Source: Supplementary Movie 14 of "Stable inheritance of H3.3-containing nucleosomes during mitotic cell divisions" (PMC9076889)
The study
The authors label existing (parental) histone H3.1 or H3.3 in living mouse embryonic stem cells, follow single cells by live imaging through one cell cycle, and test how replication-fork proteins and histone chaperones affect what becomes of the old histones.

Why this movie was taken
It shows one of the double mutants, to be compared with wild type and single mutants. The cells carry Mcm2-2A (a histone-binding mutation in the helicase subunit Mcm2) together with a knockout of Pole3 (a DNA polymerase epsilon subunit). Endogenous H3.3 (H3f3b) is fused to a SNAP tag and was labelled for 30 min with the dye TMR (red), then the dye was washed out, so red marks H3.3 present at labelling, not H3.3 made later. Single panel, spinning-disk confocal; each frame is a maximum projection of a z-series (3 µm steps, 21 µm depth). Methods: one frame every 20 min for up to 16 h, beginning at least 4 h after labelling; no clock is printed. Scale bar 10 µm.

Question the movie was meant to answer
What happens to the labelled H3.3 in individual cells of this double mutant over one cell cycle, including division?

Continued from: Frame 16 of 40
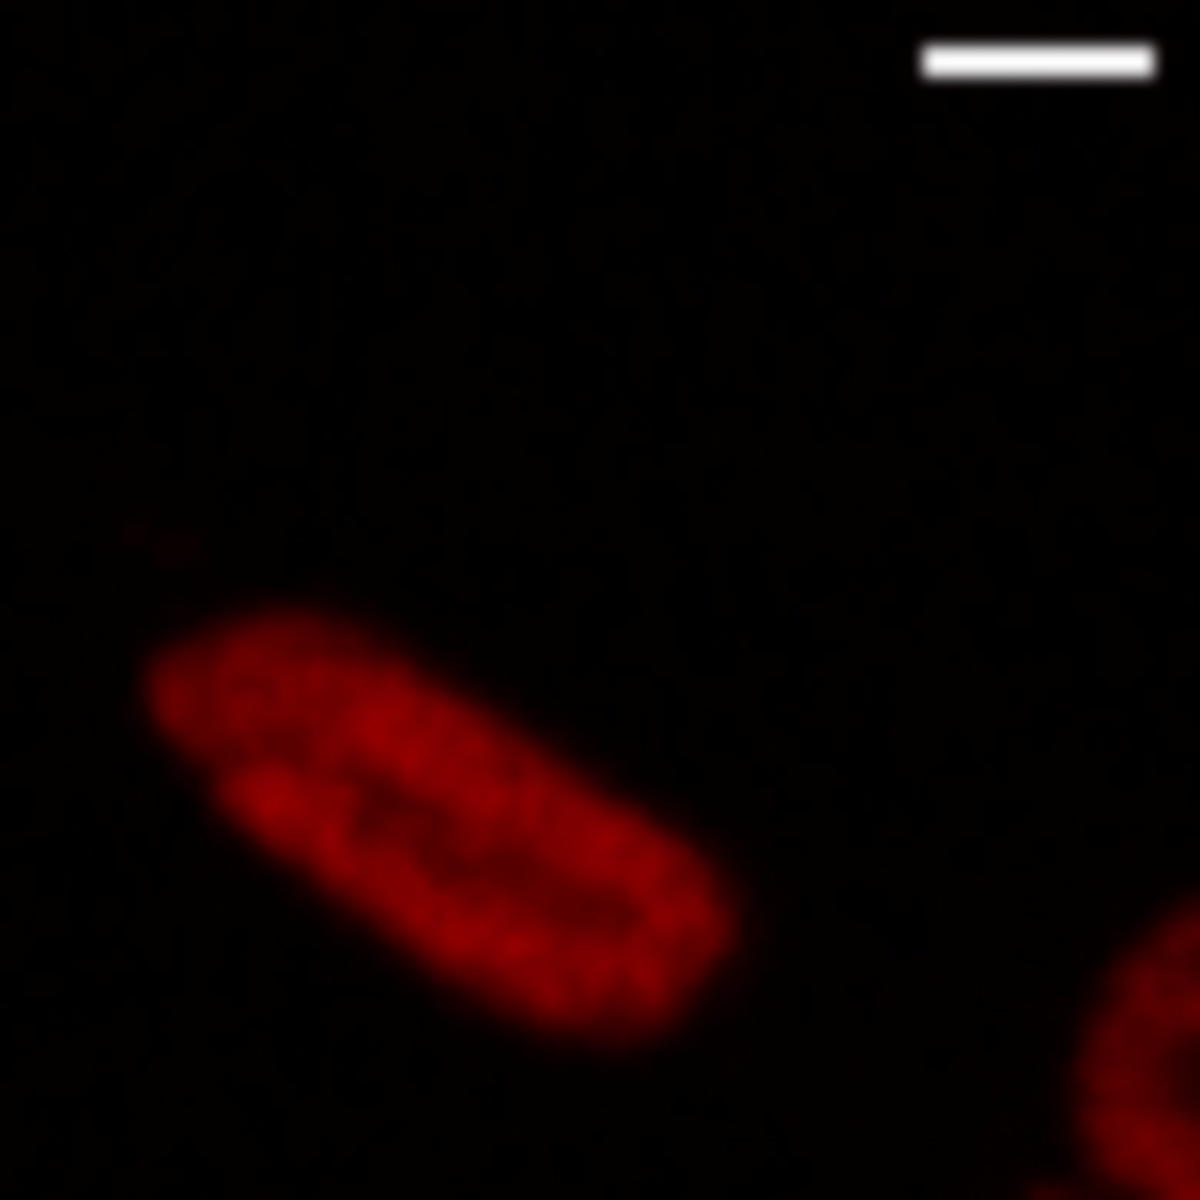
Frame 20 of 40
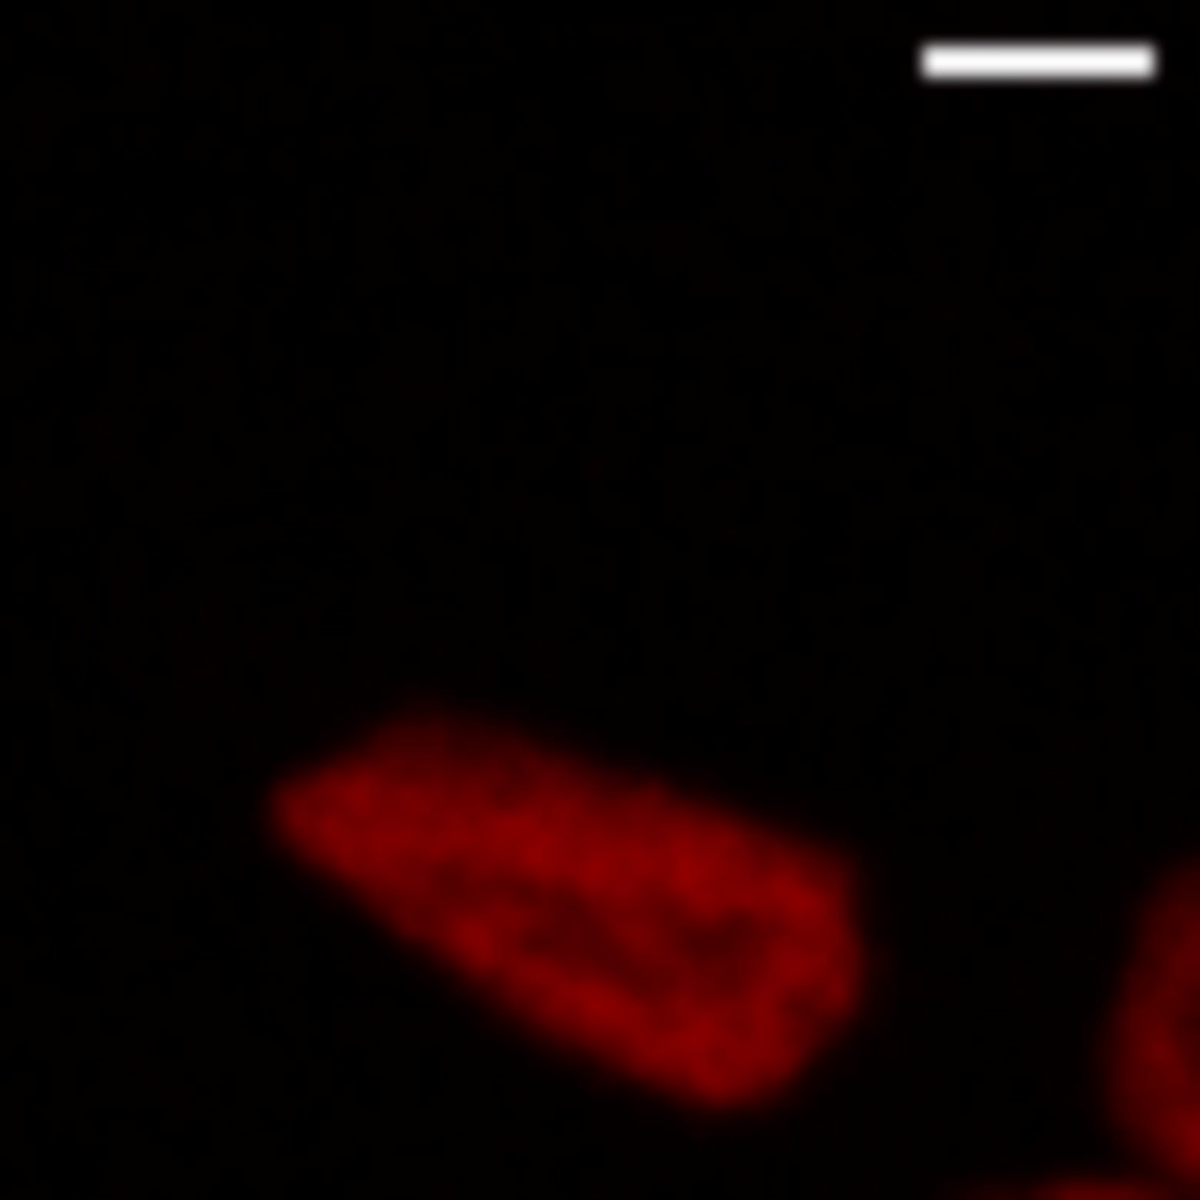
The central cell remains in interphase and shuttles within its surroundings, and its soft nucleus relaxes from a folded, plate-like form into a wedge. Over 80 min it moves toward the neighbour, pulls back about 6 µm, then advances about 10 µm in 20 min; the neighbour shifts far less, so this is the cell's own motion. The end toward the neighbour broadens to about 12 µm while the trailing end tapers, probably under uneven cytoskeletal pull.

The cleft closes within 20 min and the groove breaks into separate, partly rounded patches. Part of it was therefore fold, but these patches are better explained by nucleoli, which I played down at frame 15.

Old H3.3 has become more dilute. Its average brightness is now more than a quarter lower than at the start of filming, while the projected nucleus is about a third larger, and the summed signal has fallen by only about 4%. Nuclear growth or spreading therefore accounts for most of the dimming. After more than 6 h of filming, some replication has probably occurred, since G1 lasts only about 1.5 h of an 11 h cycle in another line of these cells (PMC13641764), but without a replication marker, retention cannot be tied to fork passage.

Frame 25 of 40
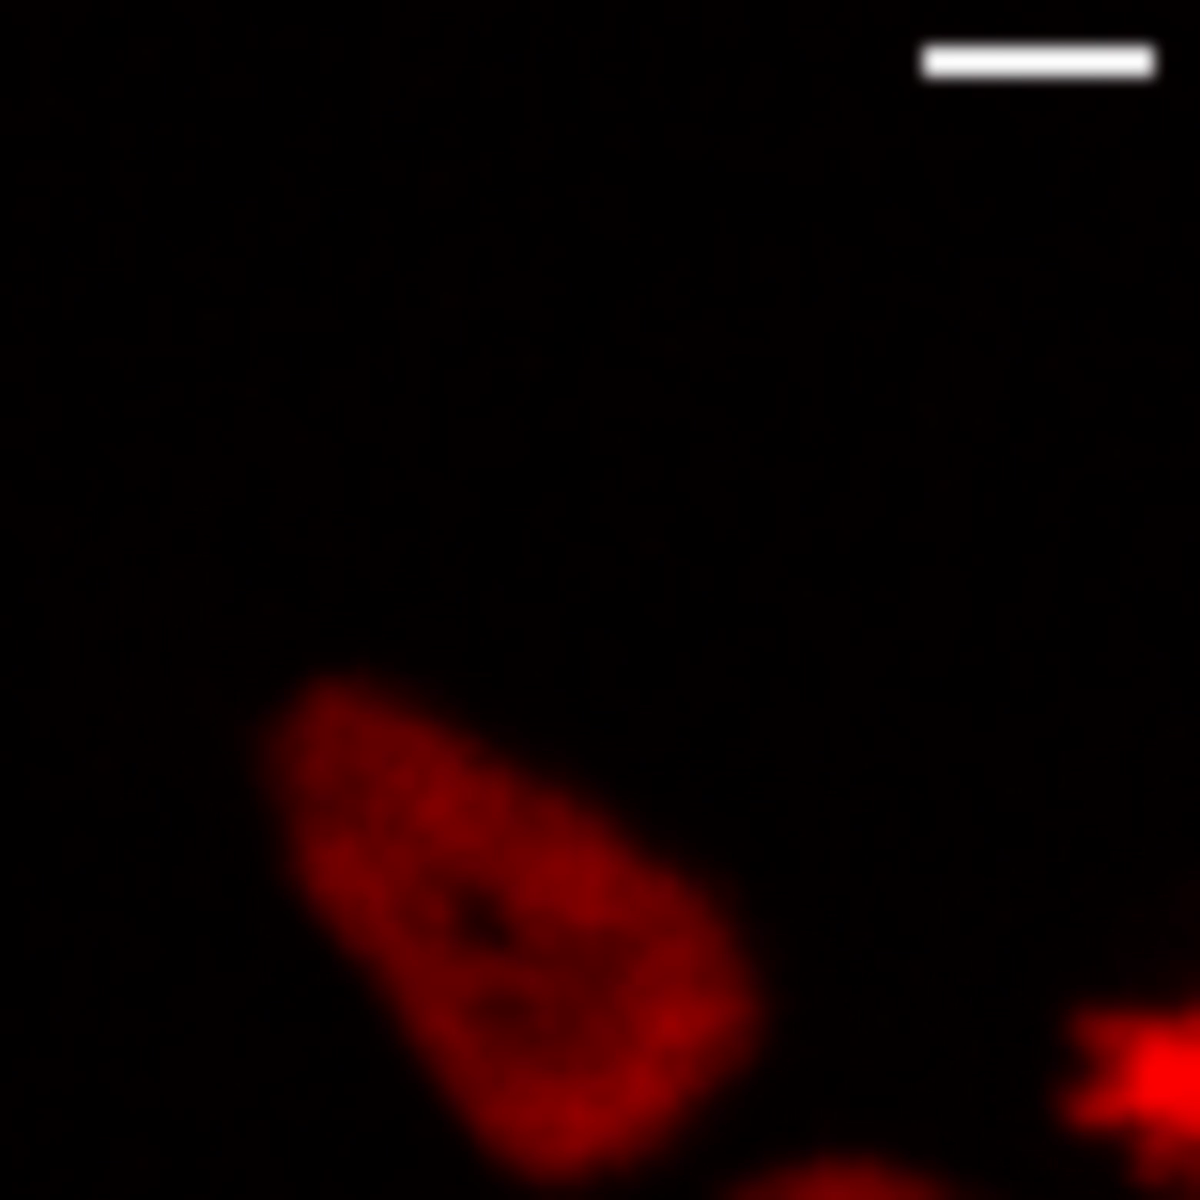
The neighbour enters mitosis and carries its old H3.3 into condensed chromosomes, while the central cell stays in interphase. The neighbour's nucleus is smooth, with a probable nucleolus, 40 min into the interval. By 80 min its chromatin has broken into coarse granules, as in prophase. Twenty minutes later it is a compact, intense mass with projecting arms, probably prometaphase, though the field edge hides the rest. Old label cannot be replenished, so the brightening reflects packing of H3.3 into less space, presumably by condensin. No cytoplasmic H3.3 is evident around the chromosomes.

At least 12 h after labelling, this neighbour has probably replicated much of its genome with labelled H3.3 present, so some survived despite both mutations; how much was lost is unknown.

The central nucleus swings its long axis by about 25°, mostly in the last 40 min. Its patches resolve as separate pockets, supporting nucleoli. Its H3.3 dims a little further, by about 7%, of which roughly half is matched by a larger outline; the remaining few per cent could be loss, bleaching or depth.

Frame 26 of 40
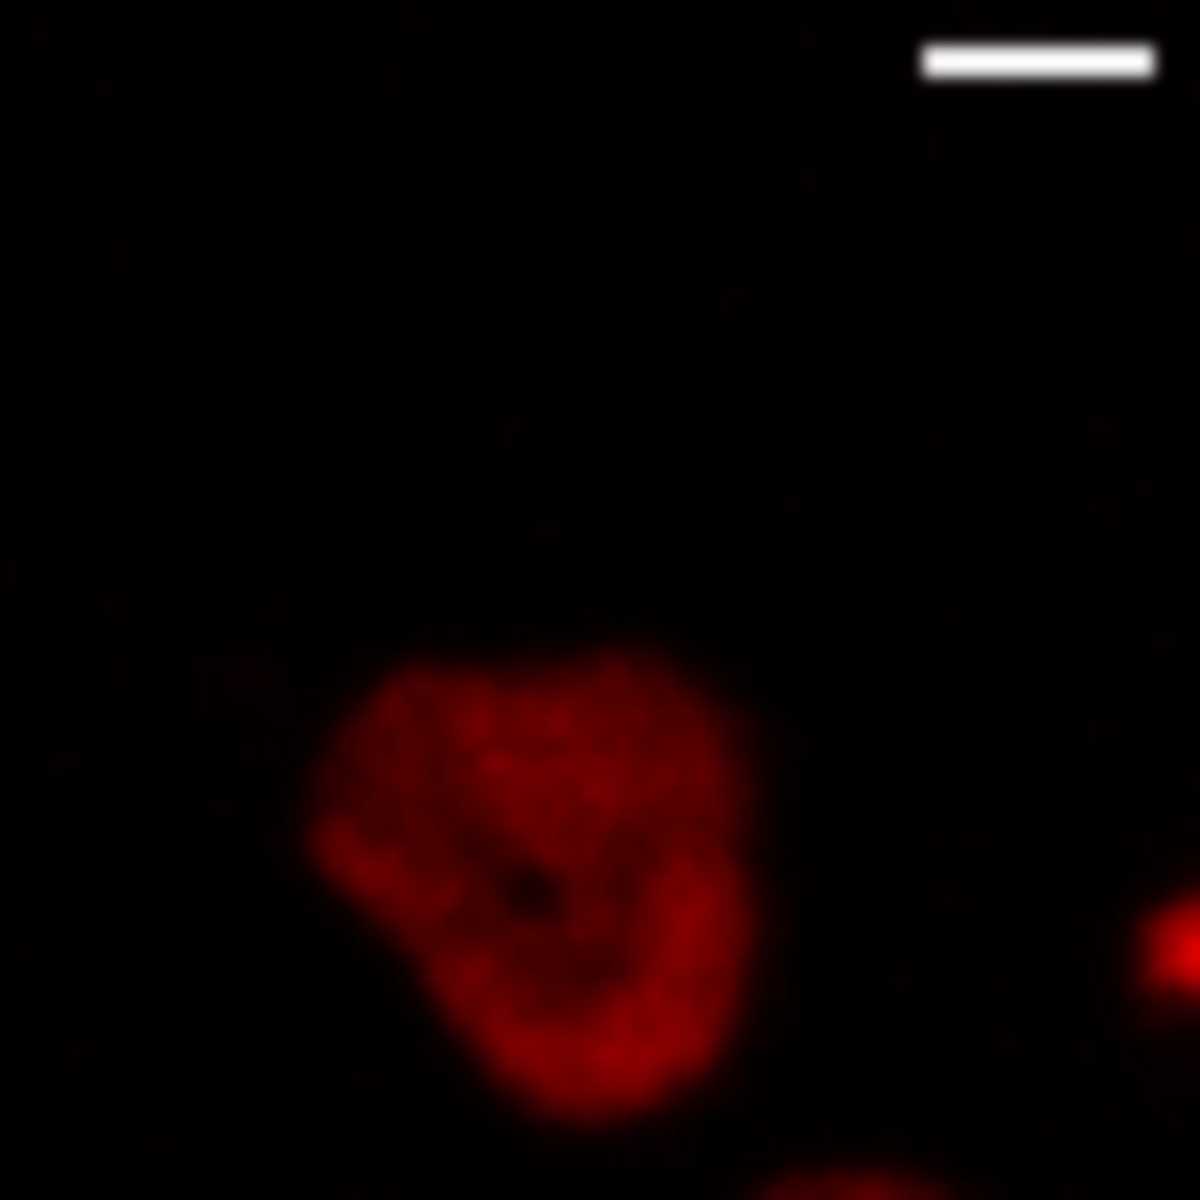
The neighbour is still in mitosis, with its old H3.3 packed into condensed chromosomes, but too little of it remains in the field to name the stage. In 20 min the broad mass with projecting arms gives way to a smooth, rounded knob about 4–5 µm across, displaced by about 5 µm. Chromosomes gathering into a metaphase plate seen at one end, or one set in anaphase, would explain this, as would the mass turning or moving out of the field. No sister set is visible, so division cannot be claimed. The smaller signal is mostly missing chromatin, not H3.3 loss.

The central cell remains in interphase, and its soft nucleus shortens from about 25 to 22 µm, spreads at the formerly narrow end and gains a shallow indentation there. Its projected area rises by about a tenth while H3.3 dims slightly and its summed signal holds, which fits flattening or rolling. One small pocket stays sharply dim through this reshaping, again fitting a nucleolus better than a fold.

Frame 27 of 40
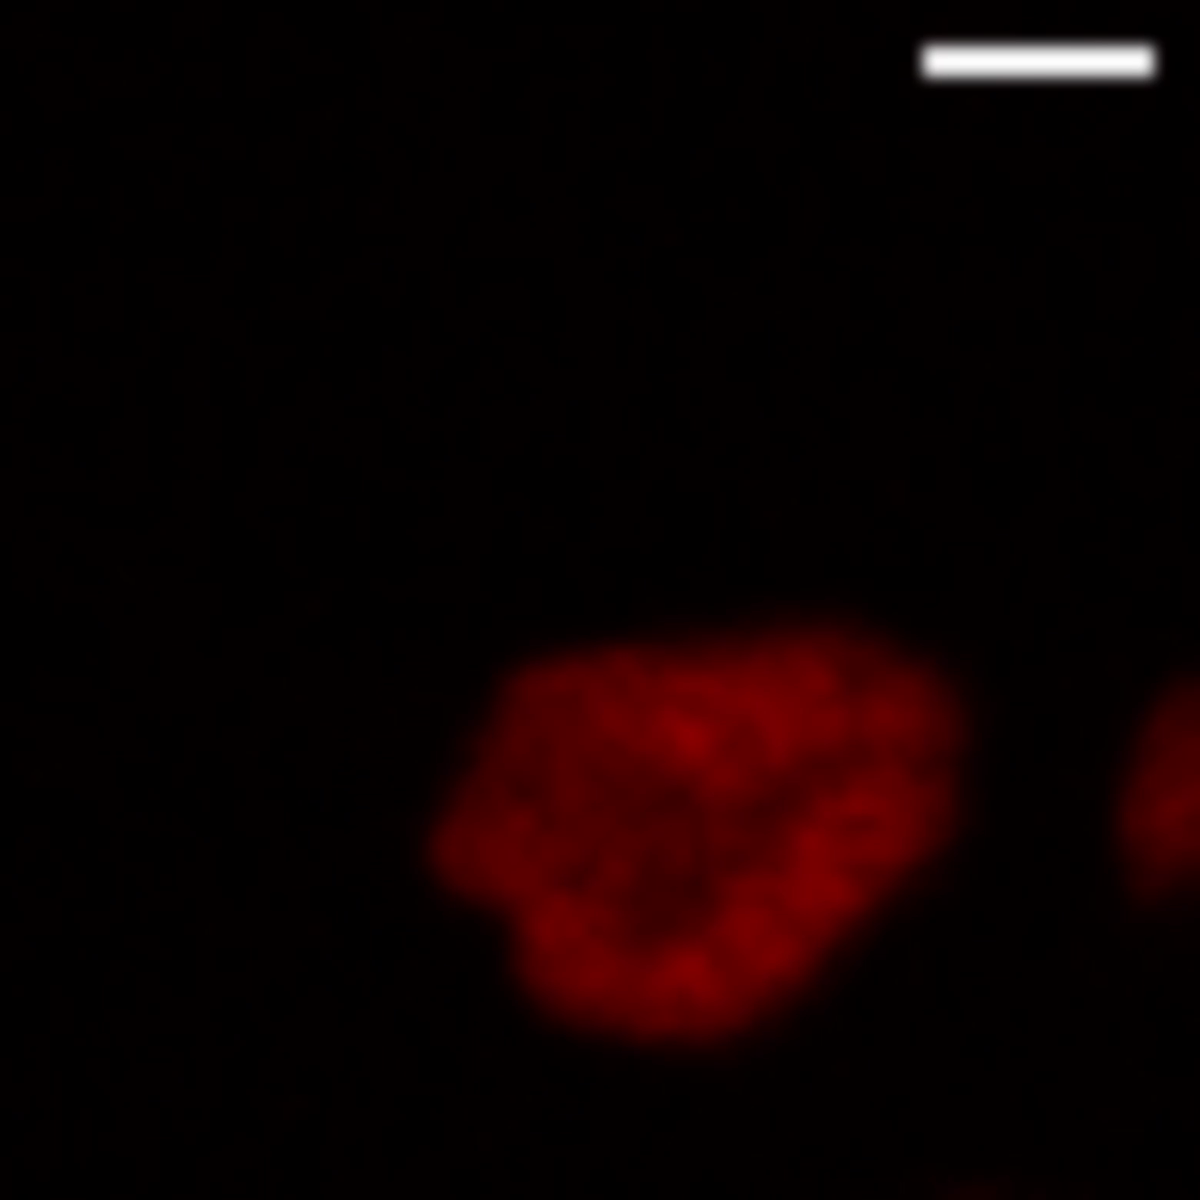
The neighbour may have left mitosis and begun to decondense its chromosomes, but the field edge leaves this open. In 20 min the compact, intense knob is replaced there by a much dimmer, smooth, elongated body about 9 µm long, lying about 7 µm away. A daughter nucleus re-forming after anaphase would fit: it would inherit a share of the old H3.3 and spread it through a larger volume. No sister is in view, however, and another interphase cell moving in as the condensed one leaves would look the same, so neither division nor equal sharing is shown.

The central nucleus shifts about 7 µm toward this body, widens along that direction and gains a notch on its trailing side. A third nucleus at the field edge shifts the same way, so stage drift may contribute. The sharp dim pocket blurs, probably through rolling. H3.3 keeps the same brightness and the same grain as before, so the central chromatin shows no sign of condensing toward mitosis.

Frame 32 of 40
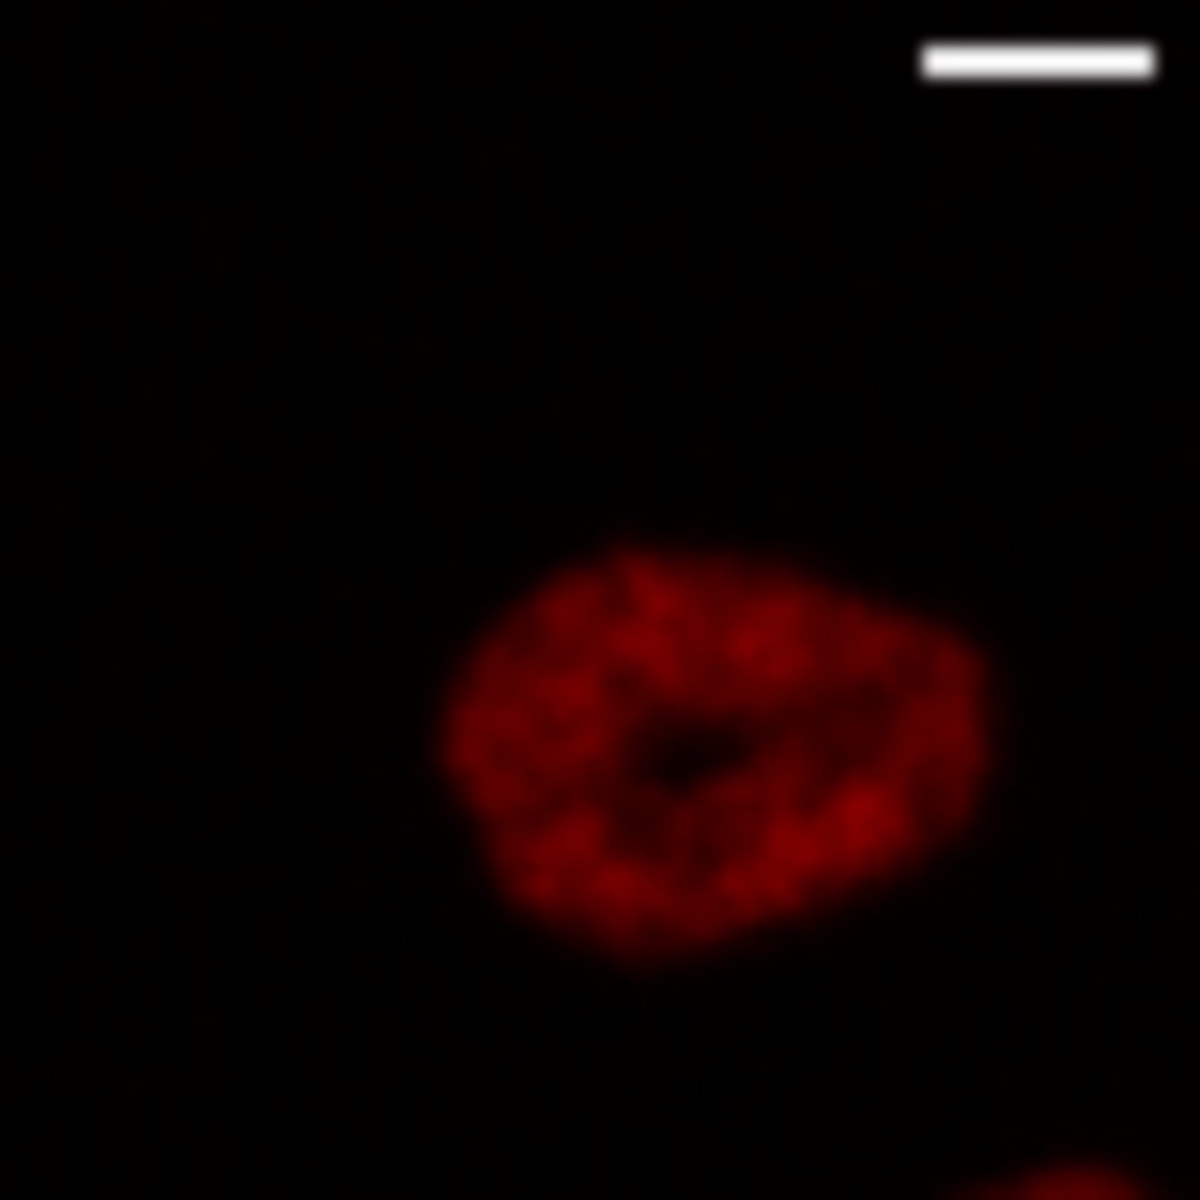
The central cell has not entered mitosis. It stays in interphase and keeps its old H3.3 in chromatin through another 100 min, at least 14 h after labelling. What changes is the chromatin's texture: from about 40 min on, H3.3 becomes gradually clumpier, with about a quarter more local contrast by the end, and the central dim pocket darkens in the last 40 min. No chromosomes individualise, and prophase should be shorter and dissolve nucleoli, so this is more likely chromatin beginning to compact in late S phase or G2, though a flatter or better focused nucleus could add to it.

The notch shallows, deepens into a slit by 80 min and closes within the next 20, so the soft envelope is probably still being folded by cytoskeletal force. The pocket outlasts the slit, which favours a nucleolus, or a thin region where the nucleus is flattened. Nuclear size, H3.3 brightness and the summed signal all hold within a few per cent.

The body at the field edge leaves view within 40 min, so the neighbour's division remains unconfirmed. Another interphase nucleus at the field edge shifts partly opposite to the central one, so drift alone does not explain their motion.

